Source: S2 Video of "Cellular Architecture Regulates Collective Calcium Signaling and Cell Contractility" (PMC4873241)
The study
The authors grow human umbilical vein endothelial cells (HUVEC) in different arrangements (isolated cells, monolayers, self-assembled capillary-like networks, micropatterned networks), add histamine, and compare cytosolic calcium using imaging and a computational model.

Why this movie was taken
It shows the monolayer arrangement, seeded at about 800 cells/mm2 and treated with 5 µM histamine; no gap junction blocker is mentioned. Cells were loaded with Fluo-3/AM, a calcium dye that is brighter when cytosolic calcium rises (shown in grey). Single panel, epi-fluorescence, no printed clock, labels or scale bar. The caption gives 1 frame per second for 250 s (250 frames) and a field of view of 860 by 688 µm, so roughly 1.8-1.9 µm per pixel. The methods say capture began once histamine was pipetted on; the exact frame of addition is not marked.

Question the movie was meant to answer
How does cytosolic calcium in individual cells of a monolayer behave over time around histamine addition, and does the time course differ between cells?

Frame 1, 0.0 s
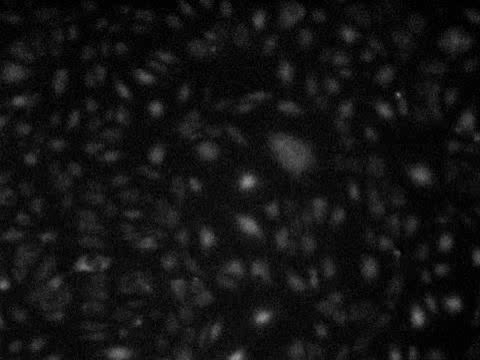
These endothelial cells, from the human umbilical vein, form a sheet like the lining of a vessel. At the seeding density, roughly 470 would share this field. They keep cytosolic calcium low, near 100 nM in other work, by pumping it into the endoplasmic reticulum (ER) and out across the plasma membrane. Histamine is known to act mainly through endothelial H1 receptors: Gq activates phospholipase C, IP3 opens ER channels, calcium floods the cytosol, and store-operated entry can then sustain it. That calcium drives nitric oxide production and loosens cell junctions. Neighbours may also share signals through gap junctions, which are apparently unblocked here. The experiment asks whether the cells respond together or each on its own schedule.

At this moment most cells appear to be at rest, with Fluo-3 dim across the sheet and no cluster or front of bright cells suggesting a spreading response. A scattered minority is brighter, but one frame cannot show whether their calcium is raised: Fluo-3 intensity also follows dye loading and cell thickness. The signal concentrates in rounded patches, probably nuclei and the thick cell centre, while thin margins fade into the background. One unusually large cell near the middle is only moderately bright. Histamine may already be arriving, but no general response is evident yet.

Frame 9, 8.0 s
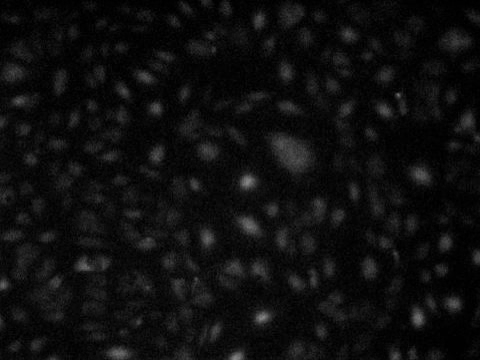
The sheet stays at rest through these eight seconds: no cell shows a Fluo-3 rise, so there is no sign yet of calcium release, either together or in single cells. Instead every cell, bright or dim, slips downward by roughly a fifth along with the haze between cells. A loss shared so evenly points to bleaching or a change in recording level rather than to cells lowering their calcium, and it warns that later slow fading cannot be read as calcium alone. The scattered brighter cells, including the large one near the middle, keep their rank, which argues against brief calcium spikes and favours fixed differences in dye loading or thickness, though a stably higher resting calcium would look the same.

The silence has two plausible causes. Histamine may still be mixing down to the cells, or it may already be bound while IP3 builds toward the level that opens ER channels. With the moment of addition unmarked, this interval cannot separate them, but it does provide a baseline for each cell.

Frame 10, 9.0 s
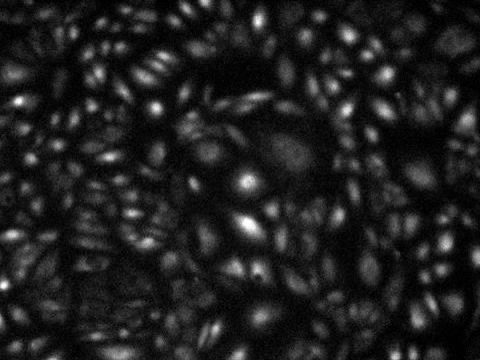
Most of the sheet releases calcium almost at once: within a second, about six cells in ten pass half of their eventual Fluo-3 rise, across the whole field. IP3 has probably crossed the threshold where calcium released through its ER channels opens more of them, making each cell's rise steep. No front travels from a starter cell across the field; a wave relayed from one origin would need more than 800 µm/s, so histamine probably triggered cells in parallel from the bath.

The cells do not respond equally, and timing is not random. Cells tend to match their neighbours: a patch in the lower left has hardly started, and the large central cell is still near rest. Shared receptor sensitivity, local arrival of histamine or coupling could explain this; in intact artery endothelium, cells of similar sensitivity do form clusters (PMC4836367). Cells caught partway up look flat and broad, with the centre no brighter than the rim, whereas cells already fully risen are sharply peaked. Calcium has probably filled their cytoplasm ahead of the nucleus, so the broad look is a stage of the rise; neighbouring cells stay sharp and in place, which argues against a focus shift.

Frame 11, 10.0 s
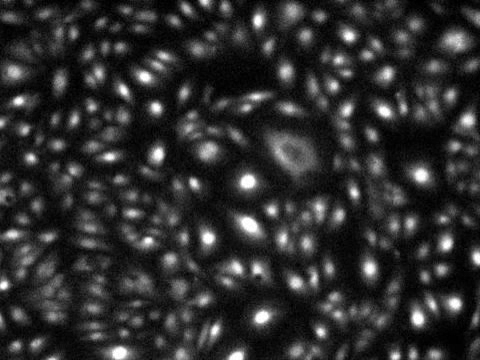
The slower cells now release calcium too, and with them recruitment is almost complete: about 95% of cells reach at least nine-tenths of their rise within one second of the main jump. The late cells include isolated ones among neighbours that had already risen and a patch in the lower left that lagged as a group, but no front advances through them. This fits cells answering bath histamine after short lags of their own, with neighbours sharing sensitivity or exposure; gap-junction help from active neighbours remains possible. Many cells that were flat and broad a second ago are now compact and brightest in the middle, as calcium probably reaches their nuclei.

The large central cell, level earlier, was delayed rather than unresponsive: its Fluo-3 rises around a darker central oval, probably the nucleus. It seems to show, one second later, the cytoplasm-first stage its neighbours have just passed. In other work significant delays between cytosolic and nuclear calcium have been reported (PMC4957432). A few of the brightest cells look saturated, so their true peaks are hidden.

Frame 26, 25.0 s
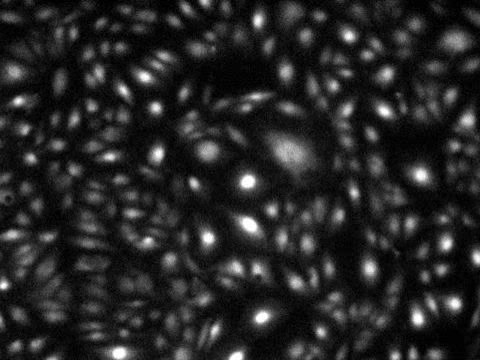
The sheet passes from release into slow, uneven recovery. In the large central cell the rise is almost complete by 11 s and peaks at 12 s: Fluo-3 fills the nucleus that was dark at 10 s and becomes brightest there, supporting the idea that calcium released around the nucleus enters it after about a second, probably through nuclear pores. The brighter nucleus need not hold more calcium, because the cell is thick there and Fluo-3 often shines more in nuclei.

From about 15 s the central cell fades steadily and by 25 s has lost nearly half of its rise. A typical cell loses only about 15% of its signal, and a few slender or broad cells lose more than a third. Pumps returning calcium to the ER and out of the cell probably now outpace release. Every cell remains above its resting signal, so continued release or store-operated entry may be slowing recovery. Saturation could hide decline in the brightest cells. The differences between neighbours argue against bleaching alone.

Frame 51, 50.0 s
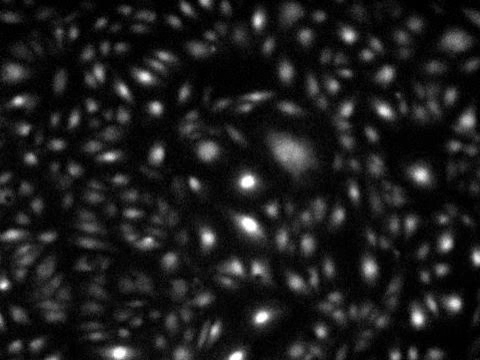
The sheet continues its slow recovery, and the cells now differ mainly in how they clear calcium. Fluo-3 falls by about a fifth in a typical cell and less in the compact ones. One slender cell, below and to the left of the large central cell, drops below its own resting signal by about 38 s, while adjacent rounder cells remain clearly visible. Bleaching under shared illumination should not single out one cell this way, so its pumps probably outpace release and entry sooner.

A few cells do not simply decay. A small cell above and to the right of the central cell, already well down from its first peak, brightens again at 40-47 s while its immediate neighbours keep fading. A small dim cell far to the left also rises and falls, with crests near 32 and 50 s. Their IP3 channels have probably begun to close and reopen, the start of private calcium oscillations. The large central cell fades only slowly here. Continued histamine signalling and store-operated entry could balance pumping in part; without calcium-free medium, the movie cannot separate entry from ongoing ER release.

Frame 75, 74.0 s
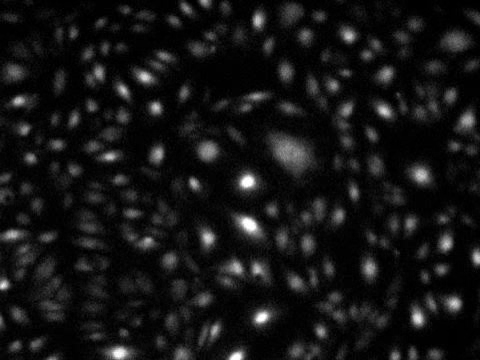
The sheet keeps recovering cell by cell, and more of the weaker responders approach their starting signal. A long, slender cell in the lower right fades gradually and is barely visible by 74 s, while brighter compact cells nearby lose less. The large central cell still declines, by about a sixth over this interval, so it has not settled onto a plateau. A typical cell loses about a quarter, with bleaching probably contributing.

A few cells again go their own way. The small dim cell far to the left crests again near 64 s, about 14 s after its last crest, while cells touching it do not follow. The slender cell that emptied by 38 s begins to brighten again at 72-74 s. Gap junctions, if open, are evidently not equalising calcium between neighbours; each cell's balance of release, entry and pumping probably sets its own course. Receptor desensitisation, which GRK2 promotes for histamine signalling in these endothelial cells (PMC4238739), could lower IP3 sooner in some cells and leave others near the level that supports repeated release.

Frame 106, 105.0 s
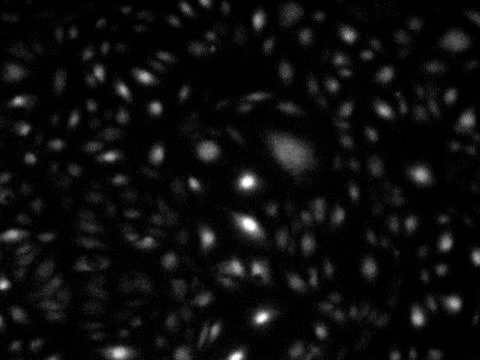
Several cells now raise their calcium a second time while the sheet around them fades. The slender cell below and to the left of the large central cell, empty since 38 s, makes a spike from about 72 to 87 s. The small cell just above it fires as that one ends, peaking at 84-85 s and again near 94 s; the order suggests a relay, but two neighbours firing by chance would look the same. The small cell above and to the right of the central cell rises from 98 s, peaks at 100-102 s and is still raised at 105 s. All three had answered the first histamine rise, so these are repeat spikes. Elsewhere a small cell in the lower left cycles every 9 to 10 s, and the dim cell far to the left about every 14 s. IP3 channels in these cells have probably recovered from inhibition and reopened, with histamine still present and stores at least partly refilled.

No wave spreads through the sheet. Most cells, including the large central one, keep dimming, and by 105 s more than half lie below their starting signal. Calcium clearance alone is unlikely to produce that, so dye loss, bleaching or recording level must contribute.

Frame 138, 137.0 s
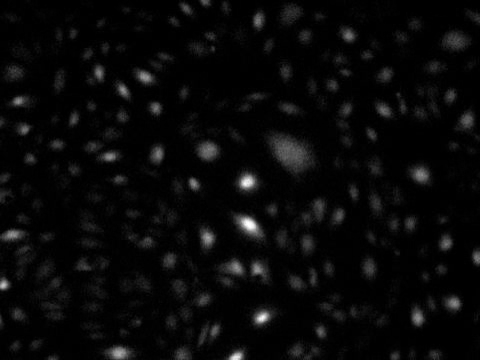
Isolated cells go on spiking as the sheet dims. The small cell above and to the right of the large central cell clears its calcium by about 113 s, so its rise at 98-102 s was a spike lasting about ten to fifteen seconds, ended probably by IP3-channel inhibition and pumping. A slender cell below and to the right of the central cell, barely visible through 131 s, rises from 132 s, peaks at 134-135 s and is already falling at 137 s. It too had responded at 9-11 s, so this is a repeat release. Illumination or focus would not pick out one cell, and no neighbour follows.

The small cell in the lower left keeps its rhythm, with crests near 114, 123 and 132 s, while cells beside it show none. A cell in the loose cluster left of the central cell brightens weakly near 124 s. These mismatched times suggest private cell timing rather than a shared rhythm.

The large central cell has now fallen back to about its starting signal, and most cells are below theirs. That does not prove calcium at rest, because the dye signal itself is being lost.

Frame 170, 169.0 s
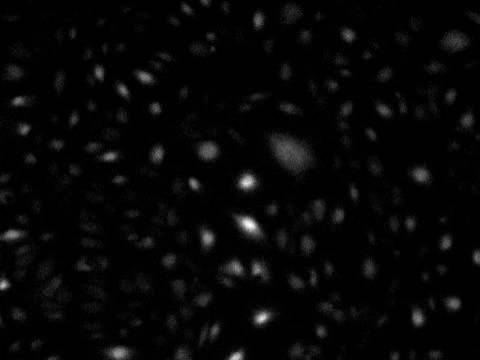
The slender cell that spiked at 132-135 s, below and to the right of the large central cell, clears its calcium in two stages: a fast fall by 142 s, then a low shoulder that lasts until about 158 s and is nearly gone by 169 s. A short burst of ER release followed by some continued release or entry would fit. It did not visibly trigger its neighbours, so any gap-junction signal stayed below their threshold.

Other cells fire too. The small cell below and to the left of the central cell, which spiked near 85 and 94 s, makes another sharp spike peaking at 144 s and fades over the next 20 s. A small cell near the lower edge rises and falls at 144, 157 and 168 s, and the lower-left cell continues its faint rhythm. Each still has enough IP3 and stored calcium to release repeatedly. Most cells stay quiet and drift down; the brightest compact cells and the central cell also dim by about a seventh. With nearly all cells below their starting signal, this shared drift says little about calcium.

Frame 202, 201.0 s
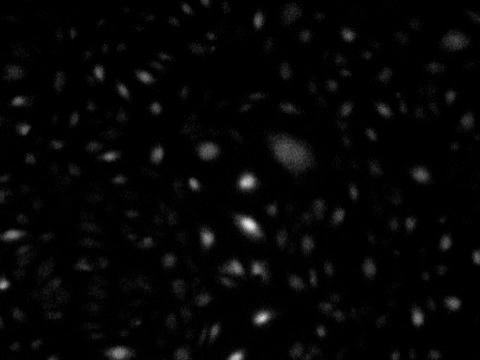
The sheet is now mostly quiet, but release has not stopped. A cell in the loose cluster left of the large central cell, almost invisible at 169 s, raises its calcium over about 170-174 s and then fades slowly, with the signal still faintly raised near 195 s. Its neighbours in the cluster do not follow. The small oscillating cell near the lower edge crests again at about 178, 187 and 201 s, and a faint cell near the upper edge begins a weak rise after 195 s. The slender cell that spiked at 134 s stays silent.

The varied shapes, from a slow-decaying rise to repeated short crests, suggest that each cell's own balance of IP3, store refilling and entry sets its pattern. Such cells are few. Residual histamine still seems enough to reopen IP3 channels in them, while desensitisation may have taken most others below that level.

Fluo-3 drifts down in nearly all remaining cells, while the brightest compact cells lose about a tenth. The drift is smooth and widespread enough that bleaching, dye loss and recording level could explain it.

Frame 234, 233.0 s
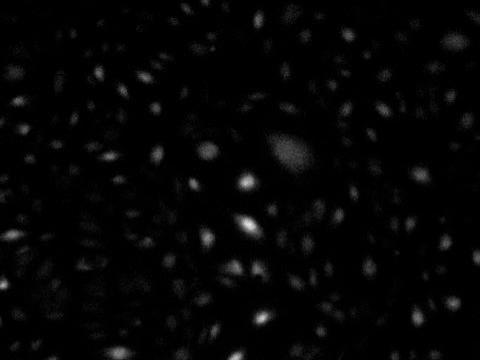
Most of the sheet stays silent, yet scattered cells still release calcium more than 200 s after the first rise began, or are about to pass that mark. The small cell beside a bright compact cell, below and to the left of the large central cell, fires again: faint at 210 s, it peaks at 215-216 s and fades within about 10 s. It had spiked near 85, 94 and 144 s, so it repeats irregularly, roughly every 50 to 70 s between bursts. The small cell near the lower edge keeps cycling, with crests near 212 and 225 s, and a small cell to the upper right of the central cell brightens modestly around 216 s. None of these passes to a neighbour.

IP3 in these few cells is probably held near the level where channels reopen once stores refill and inhibition lifts; in the many silent cells it may have fallen too low through receptor desensitisation or histamine breakdown. Fluo-3 slips slightly further in the large central cell, and the brightest compact cells hold within about 5%. Their steadiness alone does not prove raised calcium, because dye loading and thickness also set brightness.

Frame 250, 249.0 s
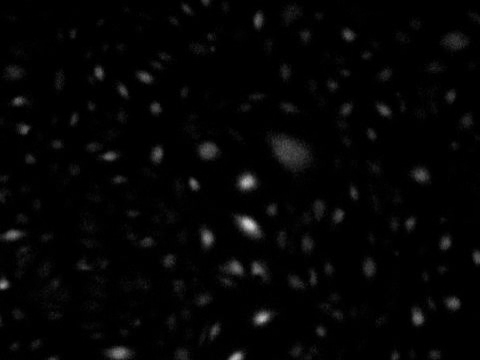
The sheet ends the recording nearly quiet: over these 16 s no cell makes a clear new spike, apart from small wavering in cells that had oscillated before, and nothing visibly passes between neighbours. Fluo-3 slips slightly in the large central cell and in most others.

Across the movie, the cells shared the onset but not what followed. Almost all rose within two seconds, with neighbours tending to match, probably because histamine reached them all from the bath. Most then made one rise and a smooth decay, some within half a minute. A minority, roughly one cell in fifteen, released calcium repeatedly, as irregular spikes or as rhythms of about 9 to 15 s. Most of these repeats stayed private. Differences in receptors, stores, entry and pumping probably set these courses. Gap junctions may still have helped recruitment, which only a blocker could test.

Nearly all cells end dimmer than they began; averaged over each whole cell, only a few of the brightest compact ones stay at or above their start. Dye loss, bleaching or recording level must therefore account for part of the late decline, and final brightness cannot be read as calcium.

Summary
Histamine probably acts through H1 receptors and IP3 to open ER calcium channels, after which pumps clear the cytosol. No cell raised its Fluo-3 through 8 s. Most endothelial cells brightened between 8 and 9 s across the whole field, with no travelling front, and about 95% had nearly completed their rise by 10 s. Neighbours tended to rise together, and a patch in the lower left lagged. This fits parallel activation from the bath, with sensitivity, exposure or coupling shared locally. From about 15 s the cells recovered at their own rates: one slender cell nearly vanished by 38 s, another by 74 s, while the large central cell lost nearly half its rise by 25 s and then declined slowly, reaching its starting signal near 137 s. A minority released calcium again. Single cells spiked at 72-87 s, at 85, 94, 144 and 215 s, at 100 s, at 134 s and at 173 s, and a few cycled every 9 to 15 s for long stretches. No wave crossed the sheet. By 249 s nearly all cells were below their starting signal, so bleaching, dye loss or recording level contributes to the late decline.

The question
The movie answers this well for timing. The typical course is a low baseline (0-8 s), one steep rise (9-12 s) and a smooth decline. Cells differ little in onset (mostly within 2 s) but far more afterwards: decay varies, and roughly one cell in fifteen shows three or more later rises, as irregular spikes or rhythms, all on different schedules. Calcium amplitudes are not clear, because of saturation in the brightest cells, uneven loading and loss of dye signal; a fall below the starting signal cannot be read as calcium clearance. Lag after histamine cannot be measured because addition is unmarked, and coupling cannot be judged without a gap junction blocker.

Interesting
First, calcium seems to fill the cytoplasm before the nucleus. The large central cell showed a dark oval at 10 s that filled by 11 s, and many smaller cells caught partway up at 9 s had centres no brighter than their rims, then became sharply peaked by 10 s. I am fairly confident of the order, less of the cause, since cell thickness could shape the pattern. Fast confocal imaging with nuclear and cytosolic calcium sensors would test it.

Second, oscillations stay mostly private inside a connected sheet. One cell in the lower left cycled about every 9 s while cells touching it did not, although two neighbours below and to the left of the central cell fired one after the other at 78 and 85 s. IP3 channels may reopen in single cells while any coupling stays below the neighbours' threshold. I am confident of the repeats, but less of the cause. An H1 blocker added mid-recording, a gap junction blocker, and uncaging IP3 in one cell would separate these.

Third, onset times are clustered among neighbours. Shared receptor levels, uneven arrival of histamine or gap junctions could each do this; in intact arteries, cells of similar sensitivity form clusters (PMC4836367). My confidence in the clustering is good, but one-second sampling is too coarse to choose a cause. Faster imaging with a flow tracer and a gap junction blocker would test it.

